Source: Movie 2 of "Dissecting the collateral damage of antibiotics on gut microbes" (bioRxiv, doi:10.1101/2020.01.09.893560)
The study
The authors measure how many antibiotics act on common human gut bacteria grown without oxygen. They use growth measurements, colony counts, live/dead staining and microscopy, and also screen for drugs that change the effect of an antibiotic.

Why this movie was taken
It follows individual Bacteroides vulgatus cells on erythromycin, a macrolide that blocks protein synthesis; a companion movie shows the same species without drug. Cells were grown for 3 h at 37 °C, then placed on a 1% agarose pad of growth medium (MGAM) containing 15 µg/ml erythromycin, five times the minimal inhibitory concentration. The slide was sealed to limit oxygen entry and imaged outside the anaerobic chamber. Single panel, phase contrast, 60x oil objective; no fluorescent marker, so grey levels are phase contrast only. 61 frames; the printed clock runs from 00:00 to 05:00, read here as hours:minutes (about 5 min per frame; the unit is not stated). Time zero is when drug was added. Scale bar 5 µm (printed "5 uM").

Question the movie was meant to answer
What do individual B. vulgatus cells look like over time in the presence of erythromycin, and does this differ from cell to cell?

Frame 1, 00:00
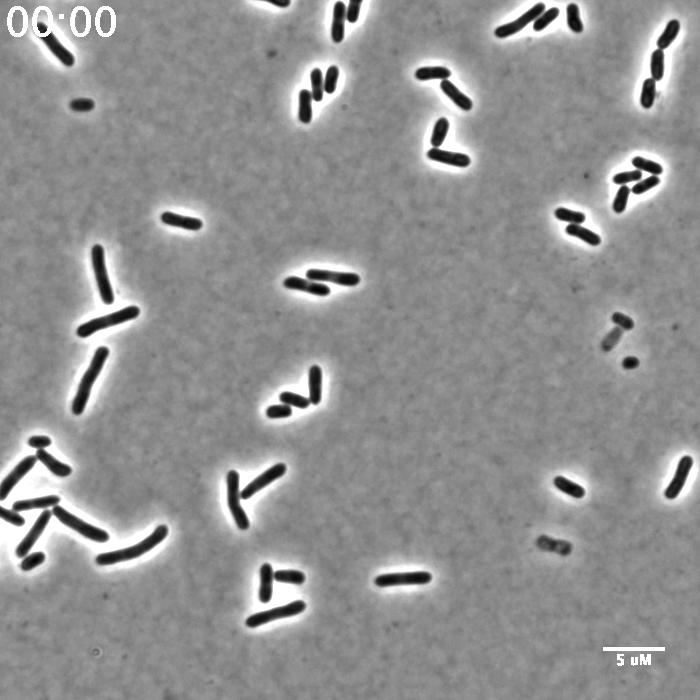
Each rod is a *Bacteroides vulgatus* cell, a Gram-negative gut anaerobe that lives by fermenting sugars. Normally it lengthens by adding wall and membrane, then divides at mid-cell, and both processes depend on ribosomes supplying new protein. Erythromycin binds the large ribosomal subunit in the tunnel through which the new peptide leaves, stalling synthesis of many proteins. Macrolides are classically regarded as growth-stopping rather than killing, so the movie asks whether cells at five times the inhibitory dose merely arrest or lose their integrity, and whether they all respond alike.

At time zero most cells look intact. They are dense and smooth-edged, and since phase darkness tracks dry mass, their envelopes are probably still holding a concentrated cytoplasm. Lengths from about 2 to 6 µm, and pairs or short chains lying end to end, fit a culture that was recently growing and dividing, with cells at different cycle stages.

The population is already mixed: one rod is a pale ghost beside a small, denser cell, and another is faint and mottled, suggesting lost or disordered contents. With the drug only just added, this damage probably predates it. Oxygen leaking under the seal could later stress this anaerobe too, so the drug-free companion movie matters.

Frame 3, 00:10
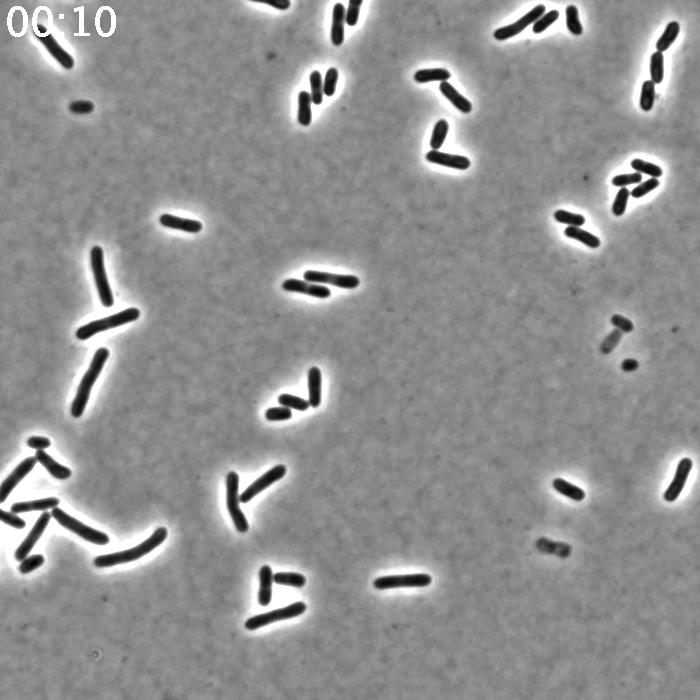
Erythromycin has already slowed growth sharply in these first 10 minutes: no *B. vulgatus* cell divides or lyses, and most rods lengthen by only 1-3%. The upper rod of the central side-by-side pair gains the most, about 0.2 µm or 4%, while the short weak-haloed cells and the mottled cell gain nothing. In the drug-free companion movie, on a similar sealed pad and the same printed clock, total cell area rises by about 20% in this time, so transfer, cooling or oxygen alone is unlikely to explain the slowdown.

Stalled ribosomes would explain it, since elongation and septum completion need newly made protein. A little residual growth is plausible: in other work erythromycin stops some nascent peptides while others pass through the tunnel (PMC5915450), and existing wall enzymes can keep working for a while.

The dense rods keep their smooth outlines and dark interiors, so their existing envelopes still hold the cytoplasm. That does not show that the cells remain viable. The pale ghost and the mottled cell have not worsened noticeably either, which supports the earlier view that their damage predates the drug.

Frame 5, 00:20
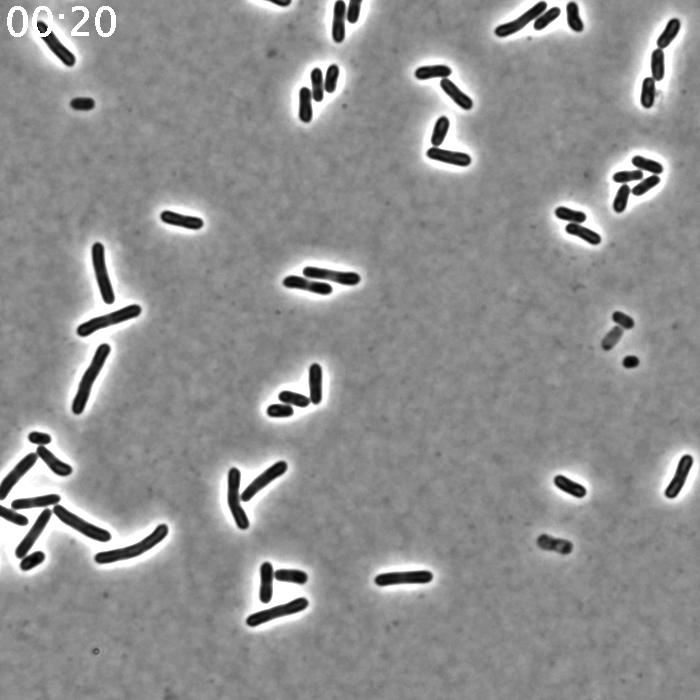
The *B. vulgatus* cells remain strongly slowed, now 20 minutes into erythromycin. None divides or lyses, and rods are only about 2-6% longer than at the start, up to about 8% (0.35 µm) in the upper rod of the central pair. Drug-free cells in the companion movie add over 40% in cell area in the same time. Growth is therefore severely restricted but not zero, probably because some protein synthesis or wall insertion by existing enzymes continues.

Several long rods have a paler or slightly narrowed middle, perhaps an early division site or separating nucleoids, yet none splits. If these cells were preparing to divide, their existing division proteins have not carried them through.

Lighter streaks inside many rods appear together at this time point along with sharper edges, which points to a focus shift rather than loss of cytoplasm. The ghost and the mottled cell remain pale and intact in outline, with no clear further decline.

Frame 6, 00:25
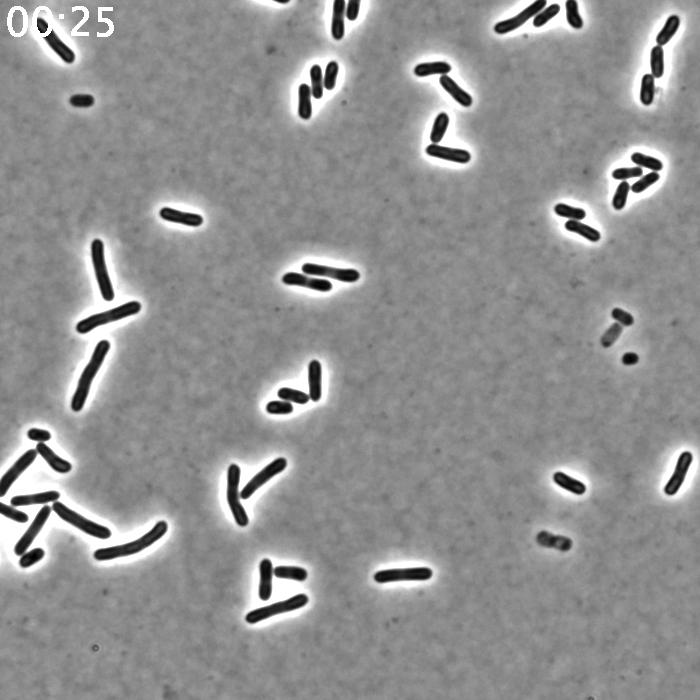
The *B. vulgatus* cells did not visibly change over these five minutes. None divides, and the dense cells still hold their contents. Five minutes is short for judging growth: the drug-free companion cells grow about 10% in this time, whereas these rods change by about a percent or less, so the severe slowdown since drug was added continues.

The paler mid-cell zones persist in the same rods, including the two lying side by side near the centre of the field, so they are probably real features of those cells, such as an early division site or a gap between nucleoids. None has narrowed noticeably, which fits division stalled for lack of new protein.

The ghost and the mottled cell are also unchanged, so there is still no sign that erythromycin is causing fresh loss of integrity.

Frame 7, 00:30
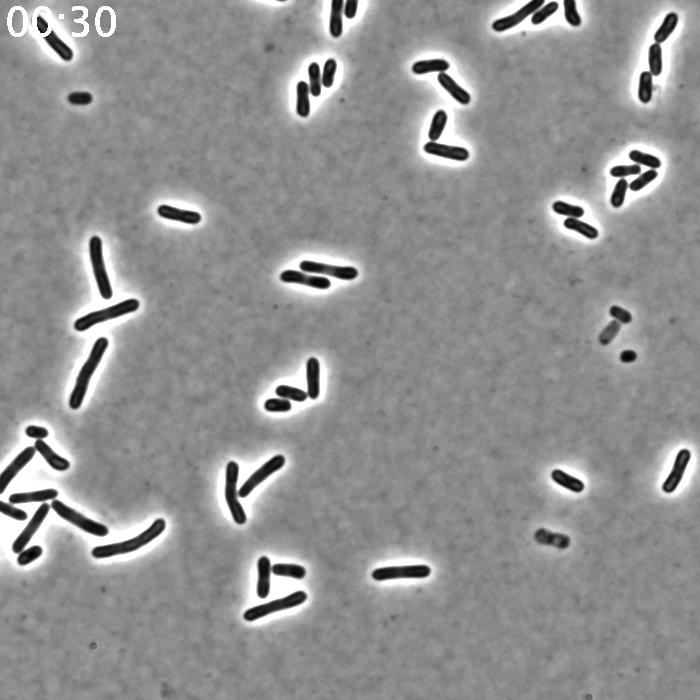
The first *B. vulgatus* cell now fails. The long rod at the inner side of the crowded cluster, next to the curved rod, is evenly dense at 00:25. By 00:30 part of it has turned pale, a dark patch remains toward the end nearest the curved rod, its halo weakens and its flank looks ragged. A sudden local breach with loss of some contents would explain this; neighbouring rods are unaffected, so it is not a focus effect.

The other cells remain strongly slowed, with no division. Rods have gained only about 2-9% since the start, up to roughly 0.4 µm in the upper rod of the central pair and the tilted rod above the triangular trio. Drug-free cells in the companion movie gain about 80% in area and divide over the same time. Short and long rods are both slowed, so the block does not depend obviously on cell-cycle stage, as expected for a shared shortage of new protein.

The ghost and mottled cell show no clear further decline. Whether the still-dense rods could resume growth cannot be read from their appearance.

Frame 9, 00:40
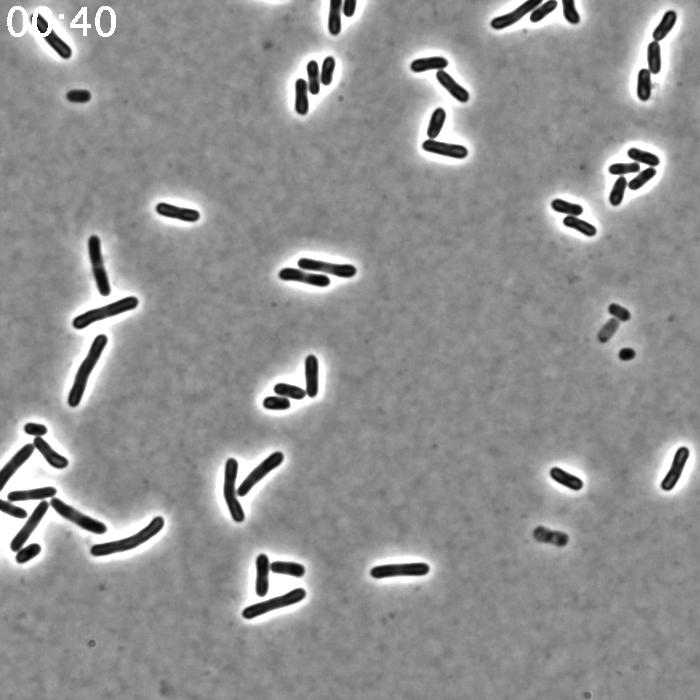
A second *B. vulgatus* rod now loses part of its contents, and here the leak itself can be seen. It is the uppermost of the three long rods in a column. By 00:35 a faint grey smear lies beside its middle and a pale band crosses the cell. By 00:40 the smear has largely gone, but the paler middle remains, the surrounding halo is weaker and the rod is about 5% shorter. That order suggests a brief leak through a local breach, with some turgor lost, rather than a focus shift, since neighbouring rods stay dense.

The breach is probably at a weak point near mid-cell, where wall enzymes may keep cutting while repair lacks new proteins; damage from before the movie could also have weakened it. The rod that failed at 00:30 in the crowded cluster keeps its pale zone and dark patch, so its change was lasting.

The other dense rods remain intact and grow very little, and the ghost and mottled cell are unchanged. Cells sharing the same growth block can therefore differ in envelope survival, though two cells cannot establish that erythromycin kills.

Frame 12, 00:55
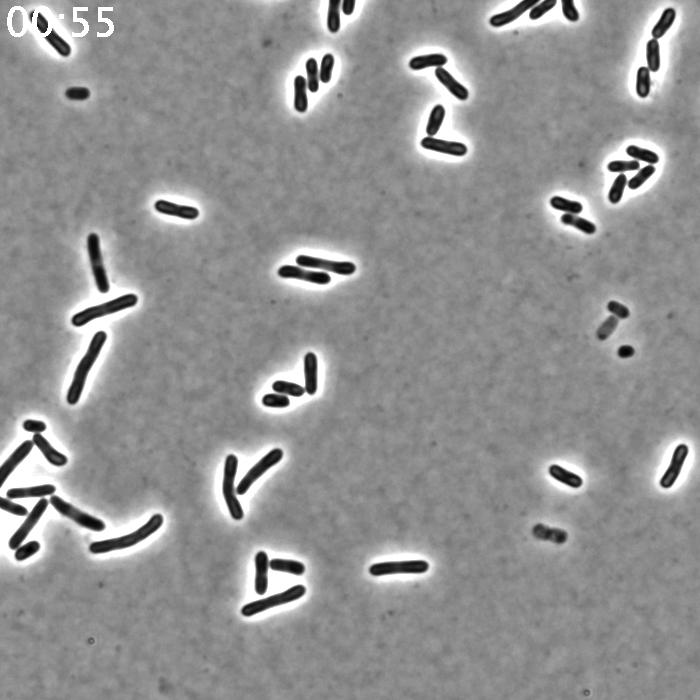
A third *B. vulgatus* cell fails while growth stays strongly restricted. In the close pair of short rods, the lower cell is evenly dense at 00:40 and has a pale band near one end by 00:45, which then persists. Local leakage, or cytoplasm retracting from part of the envelope, could explain it. No clear smear accompanies the change, so any leak was brief or small.

The two rods that failed earlier stay partly pale without collapsing to ghosts. The long cluster rod keeps its dark patch toward the end nearest the curved rod, and the uppermost column rod keeps its pale middle, so both losses were partial, perhaps limited by resealing. Both rods are now slightly shorter than before they failed, as expected if turgor no longer stretches the wall.

Most rods remain dense and undivided, and some still creep longer by a percent or two. Damage therefore varies between cells sharing the same drug block, perhaps because their wall repair or stress history differs. Even dense cells may not be viable.

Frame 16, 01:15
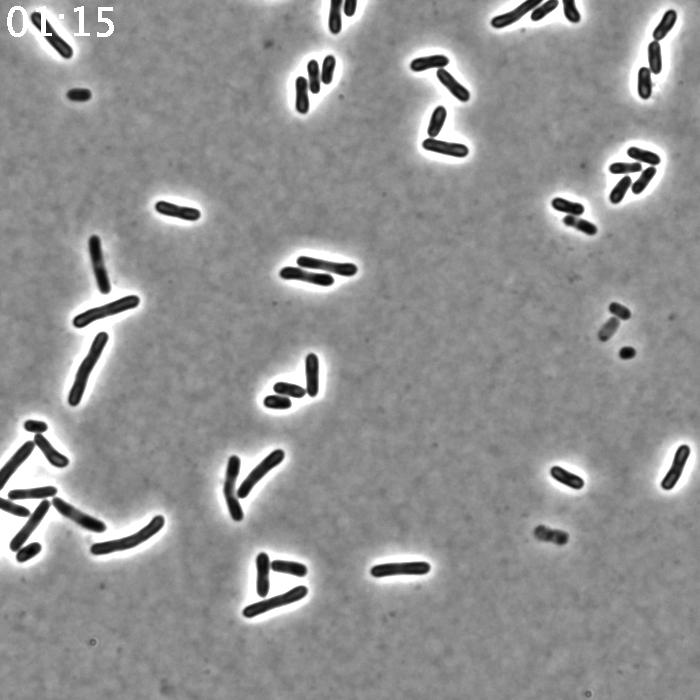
Another *B. vulgatus* cell loses contents in this interval. The bent rod of the V-shaped pair is still evenly dense at 01:05. By 01:10 a small grey smear sits against its flank near the bend and its middle is turning pale, and by 01:15 the smear is fading while the pale zone remains. Cytoplasm probably escaped through a local breach in the side wall and dispersed. Both poles stay dark, so the loss is partial, and the neighbouring rod remains dense, which argues against a focus effect.

A second visible leak near mid-cell fits a weak point there, perhaps where wall cutting outpaces repair without new proteins; bending stress could also contribute.

The cells damaged earlier remain uneven without becoming full ghosts. Most rods are still dense and undivided. Some of them, such as the tilted partner of the bent rod and the lower rod of the central pair, still lengthen by a few percent over these 20 minutes, so individual cells fail at different times within a shared but incomplete growth block. Drug-free companion cells have more than tripled their area by 01:00 without such bands, so oxygen on the pad alone is unlikely to be the cause.

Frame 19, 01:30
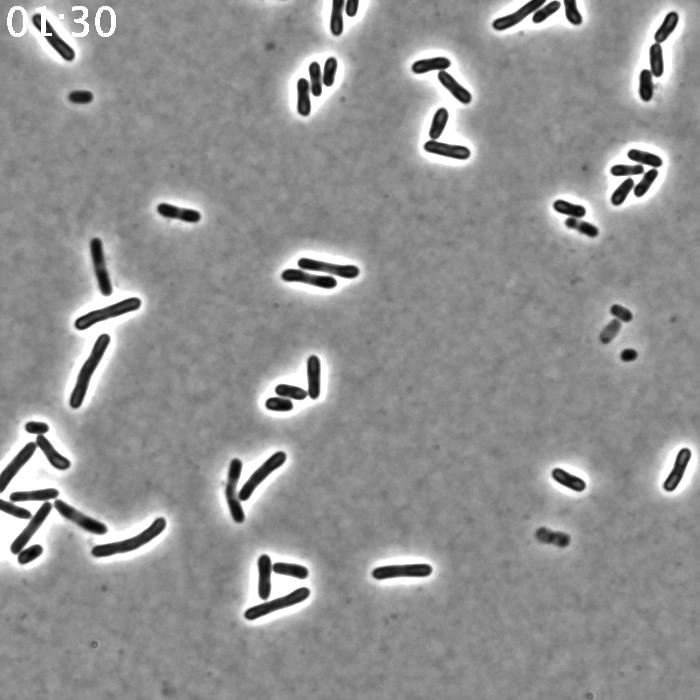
Two more *B. vulgatus* cells fail in this interval. The isolated rod above the long-rod column is evenly dense at 01:15, then by 01:20 its halo weakens and a pale zone crosses mid-cell, with only a trace of grey material at its flank. The two dark halves persist to 01:30. A brief leak is possible, as is cytoplasm condensing toward the poles. In the end-to-end chain of three, the lowest cell keeps its pale-cored interior until 01:25 and has turned darker and uneven by 01:30 as its halo weakens. The grey material at its flank was already there at time zero, so it does not mark a fresh leak.

The isolated rod touches no neighbour, so contact or bending is not required for this mid-cell change. A local weakness at a stalled division site remains plausible.

The bent rod of the V-shaped pair keeps its pale middle and dark ends, with only a trace of smear, so its loss has not become full lysis. Most other rods remain dense and undivided, and a few still lengthen very slowly: failure is staggered within a shared growth block.

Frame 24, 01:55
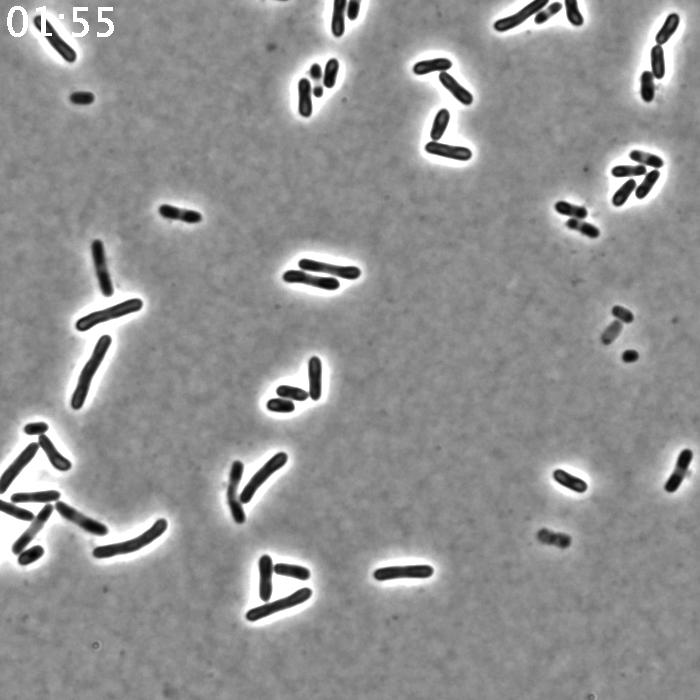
Internal failure is now reaching more of the slowed *B. vulgatus* cells. The rod nearest the edge on the ghost cell's side is evenly dense at 01:30 but has a sharp pale band by 01:35, with grey material at its flank; the uppermost rod of the four-cell group becomes banded in the same frame. In the crowded cluster, a long rod pales along its middle by about 01:40. Most strikingly, the middle cell of the three-rod group develops a pale gap by 01:45 and by 01:50 is reduced to two dark bodies within its original length, so this is not growth and division. By 01:55 the upper cell of the close pair is also banded.

Each change appears within one or two frames, then persists, suggesting abrupt failure after a variable delay. Several poles look darker than before and often no smear is visible, so cytoplasm may be condensing toward the ends as well as leaking. Delayed failure fits gradual loss of envelope maintenance without new protein. Drug-free companion cells are still dividing without such bands at this time, so pad or oxygen stress alone is an unlikely cause.

Only about a quarter of the cells have failed so far. Many rods remain dense, and a few, such as the lower rod of the central pair, still lengthen slightly.

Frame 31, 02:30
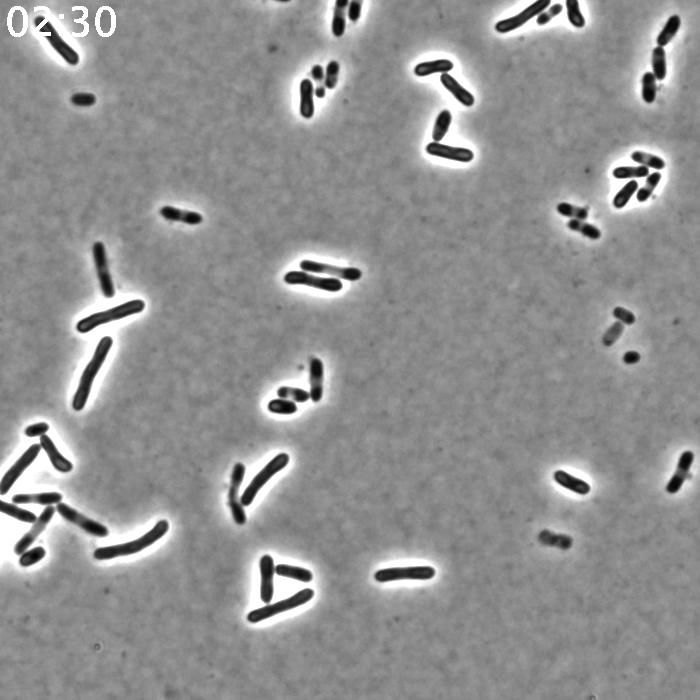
More *B. vulgatus* cells fail internally, and sometimes several at once. By 02:05 the middle rod of the L-shaped trio near the field centre has a pale band. In the same frame the two remaining rods of the end-to-end chain lose their pale cores, with grey material at their flanks, and the outer rod of the three-rod group becomes banded. The L-shaped trio's upright rod stays evenly dense until 02:05, then by 02:10 has a pale band and grey material against its flank. Their appearance within the same frame interval supports a side-wall breach. A small speck remains nearby at 02:30, so some released material, perhaps membrane or aggregated protein, does not simply disperse.

The upper rod of the central side-by-side pair is dense at 02:10 but pale along its middle by 02:15, with a dark cap at one pole. It nearly keeps its length, so the wall still holds its shape while cytoplasm condenses or leaks.

About half of the cells have now failed. The rest have nearly stopped lengthening, so the residual growth is running out. Several long rods, including two in the column, remain dense, so length alone does not decide survival; local wall weakness might.

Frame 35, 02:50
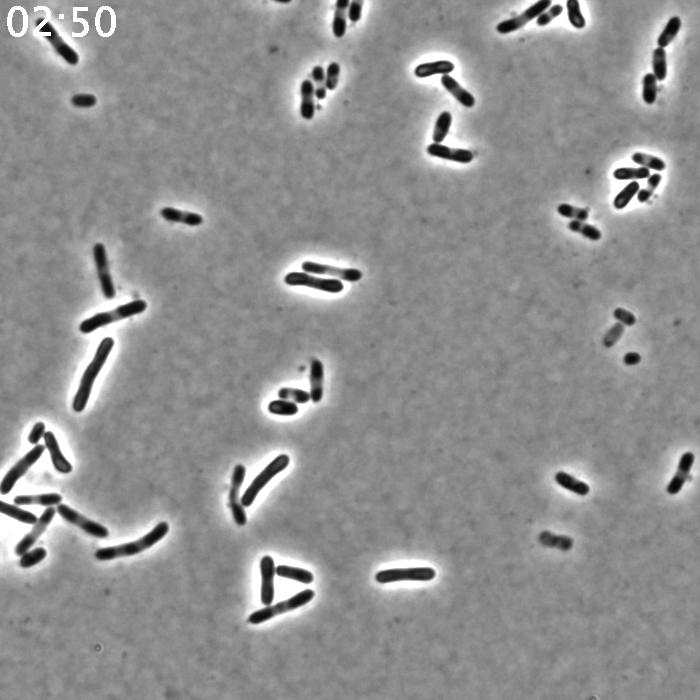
Failure now comes in a burst: about nine *B. vulgatus* cells fail between 02:30 and 02:40, including long rods that had seemed resistant, so their earlier survival was a delay rather than immunity. The middle rod of the column is evenly dense at 02:30, but by 02:35 it has a pale mid-cell band, darker halves and a speck at its flank. The curved rod near the crowded cluster and the longest rod of the triangular trio follow by 02:40. In the crowded cluster, a long rod becomes banded at 02:50 as a grey smear appears beside it. The short rod at its tip swings round in that same frame, perhaps nudged by the sudden loss of turgor or contents.

The curved rod splits its cytoplasm into three dark segments, which weakens the earlier idea of a single mid-cell weak point. Condensation around separate nucleoids, after water or soluble contents escape, could explain this pattern.

The lowest column rod and the isolated straight rod stay dense and do not elongate. Drug-free companion cells are still dividing when that movie ends at 02:45 and show no such bands where cells can be seen clearly, so failed envelope upkeep under the drug is likelier than oxygen alone.

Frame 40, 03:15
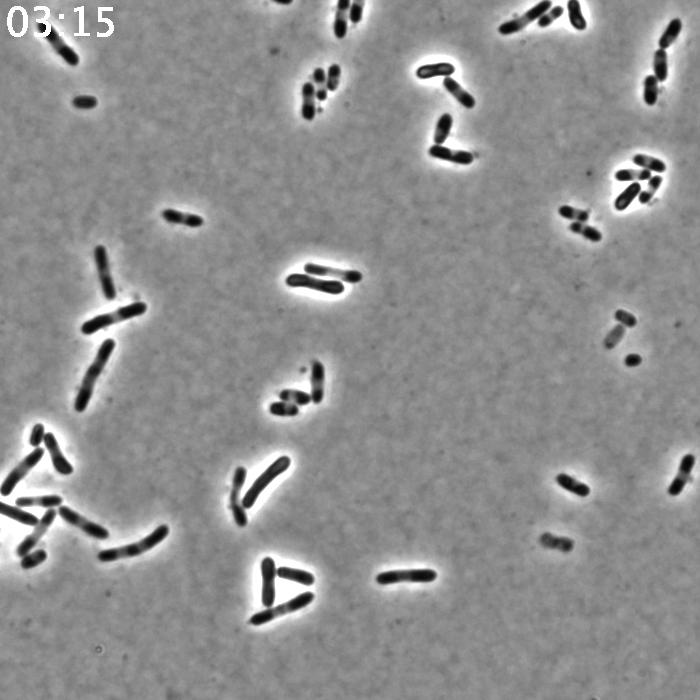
Three of the last dense long *B. vulgatus* rods now fail, so the staggered collapse continues. The lowest rod of the column is evenly dense at 02:55. By 03:00 its halo weakens, faint grey material lies along its flank, and its interior breaks into darker segments separated by paler zones. This abrupt change supports a breach with loss of turgor and some contents. The several segments, as in the curved rod, fit cytoplasm condensing around separate nucleoids better than a single weak point at mid-cell. The isolated straight rod and the swollen-ended rod at the edge of the crowded cluster follow only at 03:15, the latter losing its pale core as its swollen end turns dark.

The lowest short rod of the L-shaped trio splits into two dark bodies by 03:05, and another rod in the four-cell group also becomes banded.

All keep roughly their length at first, so the wall probably still holds their shape. The tilted rod above the triangular trio and the lower rod of the central pair remain dense, without elongating. Failing envelope upkeep could explain the variable delay; the drug-free movie has already ended, so a late contribution from oxygen cannot be checked.

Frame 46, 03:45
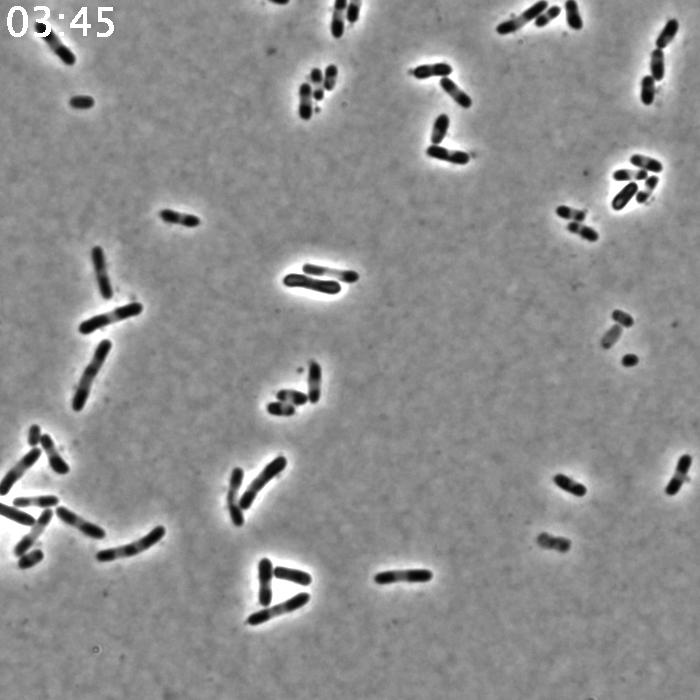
The last holdouts are now failing in the same abrupt way. The tilted *B. vulgatus* rod above the triangular trio is intact at 03:25, but by 03:30 its halo weakens and its interior divides into dark and paler zones. Its bent partner failed more than two hours earlier, so touching cells with the same drug exposure can differ greatly in timing.

The upper rod of the bent pair near the top of the field changes by 03:25. A dark speck appears at its outer pole in that same frame, which suggests a breach there, so leakage need not start at mid-cell. The upright rod of the triangular trio develops a pale band by about 03:40, and the short rod at the tip of the crowded cluster loses its halo by 03:45.

Very dense cells can look pale-cored in phase contrast, so a darker pole after failure need not be condensed cytoplasm; lost dry mass could also darken it.

The lower rod of the central pair, one rod in the four-cell group and the short rod of the triangular trio remain intact but grow no further. Most cells have failed by now, so the drug block seems to delay rather than prevent loss of integrity.

